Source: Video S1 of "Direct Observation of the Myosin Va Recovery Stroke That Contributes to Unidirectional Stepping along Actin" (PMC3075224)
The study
The authors fix the neck of single-headed chicken myosin Va to a surface, without actin, attach beads to its head, and record in real time the head–neck angle and its fluctuations while controlling ATP with light.

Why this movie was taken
It is the example recording of the basic assay, with purified protein and no cells. The neck is held on a 50 nm silica bead, almost invisible; for this recording it was bound directly, without antibody. An aggregate of 0.29 µm streptavidin beads is attached to the head through a biotinylated antibody and is seen in bright field; its orientation reports the head angle. The solution holds 200 µM caged ATP, which UV converts to ATP, and apyrase, which removes ATP with a time constant of 2–3 s. UV flashes last 0.1 s at 100% intensity; white bars in the left panel mark them. Contrast and brightness are modified. 30 frames per second, about 260 to 370 s of a longer recording, 23 °C. No scale bar is stated; the file is only 21 by 18 pixels, and the contents of any other panel are not described.

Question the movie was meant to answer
Does the orientation of the bead aggregate change over time, and if so, how is this related to the UV flashes?

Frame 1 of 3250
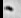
A single myosin Va head is being watched for the swing that re-primes it after a power stroke, with the usual geometry reversed: the neck is held on a nearly invisible silica bead, so the head should rotate and carry its streptavidin beads with it. In the working motor, the neck is a lever. Other work indicates that ATP binding weakens the head's grip on actin, and that the converter then swings the neck to its pre-stroke angle as ATP is hydrolysed (the recovery stroke). Phosphate release on actin allows the power stroke back. Without actin, phosphate leaves slowly, so a primed head could outlast the free ATP. UV uncages a pulse of ATP and apyrase removes it within seconds, so the experiment asks whether nucleotide alone sets the head–neck angle and how freely the joint fluctuates.

For now, the head's orientation is reported by an elongated, lobed aggregate lying nearly level, with one end dipping slightly; its asymmetry makes rotation readable. No flash mark is distinguishable from the panel's border. Free ATP is therefore probably low, favouring a post-stroke head, but this excerpt starts 260 s into the recording and one frame cannot reveal the bound nucleotide or the fluctuations. This angle is the reference.

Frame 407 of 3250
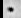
The myosin head rocks about its fixed neck within one side-leaning range, and a pulse of ATP is released near the end of this interval. The aggregate's lean scatters by about 12° around a steady mean, and it shortens and lengthens between moments 0.2 s apart without any lasting trend. This is expected of thermal motion about a compliant head–neck joint. The end that dipped at the start stays nearly in place while the rest shifts, so the tether probably lies near that end. Shortening to a compact, still dark body suggests the long axis tilts out of the focal plane, though the coarse image makes the angle uncertain.

The white bar that marks a UV flash appears at about 12.8 s, so caged ATP is released while the head still leans. In the 0.7 s since then the head has kept rocking in the same range. If apyrase had kept free ATP low until now, leaning would be the angle of a head waiting for ATP, probably post-stroke. A head that already held products from earlier in the recording is not excluded. A delay is not surprising, because a recovery stroke needs ATP to bind first.

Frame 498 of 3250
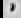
The myosin head swings out of its leaning range about 1.2 s after the UV flash and stays in an orientation not seen before, as expected if it bound the released ATP and made a recovery stroke. Between about 13.6 and 14.2 s the aggregate rotates from its low lean through the vertical to slightly past it. It then stays broadly upright for the rest of the interval, about 2.5 s. The lower end barely moves while the free end sweeps sideways, which supports a tether near the lower end. The upright aggregate also rocks by some 15° about its new mean, and doubled images of the free end show movement within a single frame, as expected for thermal motion about a flexible joint.

Apyrase removes ATP with a time constant of 2–3 s, so more than half of the pulse should still be free when the head swings. The leaning angle is then probably post-stroke and the upright angle probably primed. This rests on one flash and one swing, so a swing that merely happened to follow the flash, or a long thermal excursion, remains possible.

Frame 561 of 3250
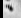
The myosin head leaves its upright orientation and swings back to the side-leaning range of the start, about 5.5 s after the flash. For the first 1.6 s it stays upright and only wavers. Within about 0.2 s it is then leaning again, with the lower end still nearly fixed, and it remains there for the last moments of the interval. A free particle sweeps past on the leaning side just as the head returns, so a push or optical overlap could have contributed.

The head was therefore upright for about 4 s, with fast swings in and out. This suggests two preferred head–neck angles rather than free wobble about one. If upright is the primed angle, this is the reversal of the recovery stroke, at a time when apyrase should have removed most of the ATP. Without actin, myosin 5a turns over ATP at only about 0.02 per second, limited by phosphate release (PMC3641075), so a primed head should last tens of seconds on average. A 4 s stay is short for that, though single dwells vary widely. Return before hydrolysis or before phosphate release would also fit.

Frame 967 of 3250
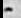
The myosin head stays in its side-leaning range and fluctuates there for 13.5 s, with no visit to the upright range at moments 0.2 s apart. From a fixed end that barely moves, the aggregate leans obliquely, shortens, spreads and at times lies level. These swings go both ways and follow no trend, with a scatter of about 13° like that before the flash, as expected for thermal motion about a compliant head–neck joint within one preferred angle. Against this long lean, the earlier 4 s upright stay looks like a separate range rather than the tail of ordinary rocking.

A bright patch followed by a dark body crosses the field beside the aggregate early in the interval. It moves on within about 0.4 s, so it is a free particle drifting past and not a sign of ATP release. No flash bar is seen, although a 0.1 s bar can fall between these moments. By now apyrase should have removed nearly all the ATP of the first pulse, so a quiet head at its probable post-stroke angle is what low ATP predicts.

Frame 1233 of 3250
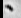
The myosin head stays in its side-leaning range for another 9 s, rocking about the fixed neck with no sustained swing. Around the lower end that still barely shifts, the free end moves between nearly level and a steep lean and back, mostly within 0.2 s. Because these changes are quick and reverse, thermal bending of a compliant head–neck joint explains them better than a new stroke. The steepest leans, about 1 s and 7 s before the end, were each undone by the next few moments, and the final oblique lean is no steeper than many before it.

The evenly spaced teeth along the aggregate come and go, so they are not individual beads. They are more likely interleaved camera fields catching the free end at two positions, which would mean movement within a single frame.

The head has now leaned for about 22 s since its return, against 4 s upright. Leaning is thus the longer-lived state so far. That fits a head waiting at its probable post-stroke angle with little free ATP, since no further flash bar has been seen, though a brief one could have been missed.

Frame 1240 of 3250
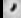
The myosin head swings abruptly out of its leaning range, the sharpest rotation seen so far. Between two moments 0.2 s apart the aggregate's free end sweeps from a low lean on one side through the vertical to past it, very roughly 80° in projection. The swing itself could have been faster. The lower end barely moves, so the head pivots about its tethered neck. A faint second outline beside the free end suggests it still jitters within one frame.

The head thus re-enters the upright range after about 22 s of leaning, which strengthens the case for two preferred angles. The rotation is fast compared with the long wait, as expected if a slow event, such as the arrival of ATP, triggers a rapid conformational change. By analogy with the first swing after the flash, this is probably another recovery stroke. No flash bar is seen before it, but a 0.1 s flash could have been missed, and ATP from the first pulse should be essentially gone after 28 s. A large thermal excursion is not excluded by so brief an upright view.

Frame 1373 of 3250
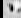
The myosin head keeps its new orientation for more than 4 s, which makes the abrupt swing look like a change of preferred angle rather than a brief thermal excursion. Around its nearly fixed lower end, the aggregate rocks between vertical and an oblique tilt beyond it, in both directions, as expected of a compliant joint fluctuating about a new mean.

At the last moment the aggregate is shorter and tips back toward the side it leaned to before, its free end doubled by movement within the frame. A similar tip about 1.2 s earlier was undone within 0.2 s, so this too is probably one large fluctuation, although it could begin a return as after the earlier 4 s upright stay.

Over the last 1.5 s a free particle with a bright surround drifts past the aggregate, ending on the far side. Contact or optical overlap could distort these last orientations. No flash bar is seen, so this stay is not tied to a particular release of ATP.

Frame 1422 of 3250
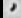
The myosin head stays in its new orientation and does not return. About 6 s after the abrupt swing it has now outlasted the earlier 4 s upright stay, which strengthens the case for a stable second head–neck angle. The backward tip that I thought might begin a return was reversed within about 0.3 s, so it was a brief excursion. It was possibly helped by the passing particle, which has since left. The new angle does not depend on that particle, because the head keeps it afterwards.

For about a second the aggregate stands near vertical over its nearly fixed lower end, its free end often doubled by movement within the frame. In the last 0.3 s it tilts obliquely to the far side, away from the old lean. The head visited that tilt earlier in this stay, so thermal rocking of a compliant joint probably explains it. If upright is the primed angle, as the flash before the first stay suggests, the head now holds ATP or its products, but no flash bar has been seen for this stay.

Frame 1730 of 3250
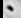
The myosin head keeps its second angle for almost all of this interval and tips into the old lean only at the very last moment. It has now been upright for about 16 s since the abrupt swing. During that time the aggregate rocks between the far side and slightly past vertical over its nearly fixed lower end, as expected for a compliant joint fluctuating about one mean. A few backward tips are undone within a moment or two. Then, within 0.2 s, the aggregate goes from nearly vertical to lying obliquely on its original side.

This could be the recovery stroke being reversed, but one moment in the lean cannot be told from another brief excursion, and free particles are drifting past nearby. If the upright range is the primed one, 16 s would outlast a 2–3 s ATP pulse. It would suit a head that releases phosphate slowly without actin, better than the earlier 4 s stay did. No flash bar is seen in this interval, so what started the stay remains open.

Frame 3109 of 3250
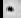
The myosin head switches several times between the same two angles over these 46 s and ends in the lean. The lean that had just begun lasts only about 0.8 s. By 58.4 s the head is back in the upright range, apart from one tip past vertical, and it stays there for about 21 s, until 79.7 s. It then leans for about 20 s, is upright again from about 99.8 to 103.1 s, and leans from 103.2 s to now. The swings at 79.7, 99.7 and 103.1 s each take no more than about 0.2 s, and the lower end keeps its place throughout, so the neck and bead attachments have held.

The brief lean could be a true reversal followed by a new stroke, or an excursion. A particle drifting past may have helped it, and if it is set aside the upright stay lasted about 38 s in all. Dwells of seconds to tens of seconds are in the range expected if slow phosphate release sets the life of the primed state. The return to nearly the same mean orientation each time indicates two reproducible energy minima, with thermal rocking of 12–14° inside each long stay. The short third stay stands slightly nearer vertical than the others.

No flash bar is seen, but a 0.1 s bar would be missed about half the time at this sampling. The upright entries here are therefore not tied to ATP release.

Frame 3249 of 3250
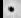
The myosin head stays in its side-leaning range for the last 4.7 s and keeps fluctuating, with no upright stay at moments 0.2 s apart. Over an end that shifts little, the aggregate goes from nearly level to oblique, becomes compact by about 1.6 s, stretches into a smooth oblique lean at about 3 s, and shortens again by the end. Such back-and-forth changes fit thermal rocking of a compliant head–neck joint, partly out of the focal plane. The compact form is therefore part of ordinary rocking in the lean.

The teeth vanish when the aggregate is momentarily smooth in outline, which supports reading them as movement within one frame.

The head thus ends in the range where it began, having stayed upright for about 4 s, then for about 16 and 21 s separated by a brief lean, and finally for about 3 s. That fits reversible switching between two angles, with leaning probably post-stroke and upright probably primed, because the first upright stay began about 1.2 s after the one flash that is visible. The later swings have no visible flash before them, so they cannot be shown to be ATP-driven.

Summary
A single myosin Va head pivots on its fixed neck, and its bead aggregate reports the head–neck angle. In other work, ATP binding and hydrolysis re-prime the head (recovery stroke); without actin, phosphate leaves slowly, so a primed head can outlast the ATP pulse. Here the head switches between two ranges whose mean orientations differ by roughly 75–80° in projection, and it rocks by about 12–17° inside each longer stay, apparently by thermal motion about a compliant joint. It leans until about 13.7 s, is upright to 18.3 s, leans for about 22 s, and is upright from 41.2 to 79.7 s apart from a lean of about 0.8 s at 57.6 s. It then leans for 20 s, is upright from 99.8 to 103.1 s, and leans to the end at 108.3 s. Most swings take no more than about 0.2 s, about an end that hardly moves; the first takes up to 0.6 s. A UV flash is marked at 12.8 s, about 1.2 s before the first swing to upright. Leaning is therefore probably post-stroke and upright probably primed.

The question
The orientation does change: frames 1 and 561 show the leaning range, frames 1240 and 1422 the upright range, and frame 3249 a leaning head again. Rapid reversible switching between two reproducible ranges fits better than wobble about one angle. The relation to the flashes is answered only in part. The flash bar seen at frame 385 precedes the first upright stay while much of its ATP should still be free, as an ATP-driven recovery stroke predicts. This is one pairing. The later upright entries, at 41.2, 58.4 and 99.8 s, have no visible bar before them. Only moments 0.2 s apart could be examined, so about half of all 0.1 s bars would be missed, and unseen flashes could precede them. Matching every frame to the flash log, with UV controls lacking caged ATP, would settle it.

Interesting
1. The head returns to nearly the same two mean orientations again and again: the first, second and third long upright stays look alike when averaged, and so do the leans. This could mean energy minima set by the converter. Fairly sure of the two ranges; transient bead–surface sticking could mimic them, though the continued rocking argues against it. Test with angle histograms from many molecules and converter mutants.

2. The upright stays differ: about 4, 16, 21 and 3 s, or 4, 38 and 3 s if the brief lean is an excursion. Myosin 5a without actin turns over ATP at about 0.02 per second, limited by phosphate release (PMC3641075), which predicts a mean near 50 s with wide scatter. The short stays could instead be reversal before phosphate release. Low confidence with so few events. Test the dwell distribution, and whether added phosphate or actin changes it.

3. The aggregate often becomes compact while leaning (frame 3249) but stays extended when upright, suggesting that the leaning head also bends or twists out of plane. Moderately sure of the tilt, but it could arise in the antibody linkage. Test with three-dimensional tracking and a stiffer head attachment, comparing fluctuations between nucleotide states.

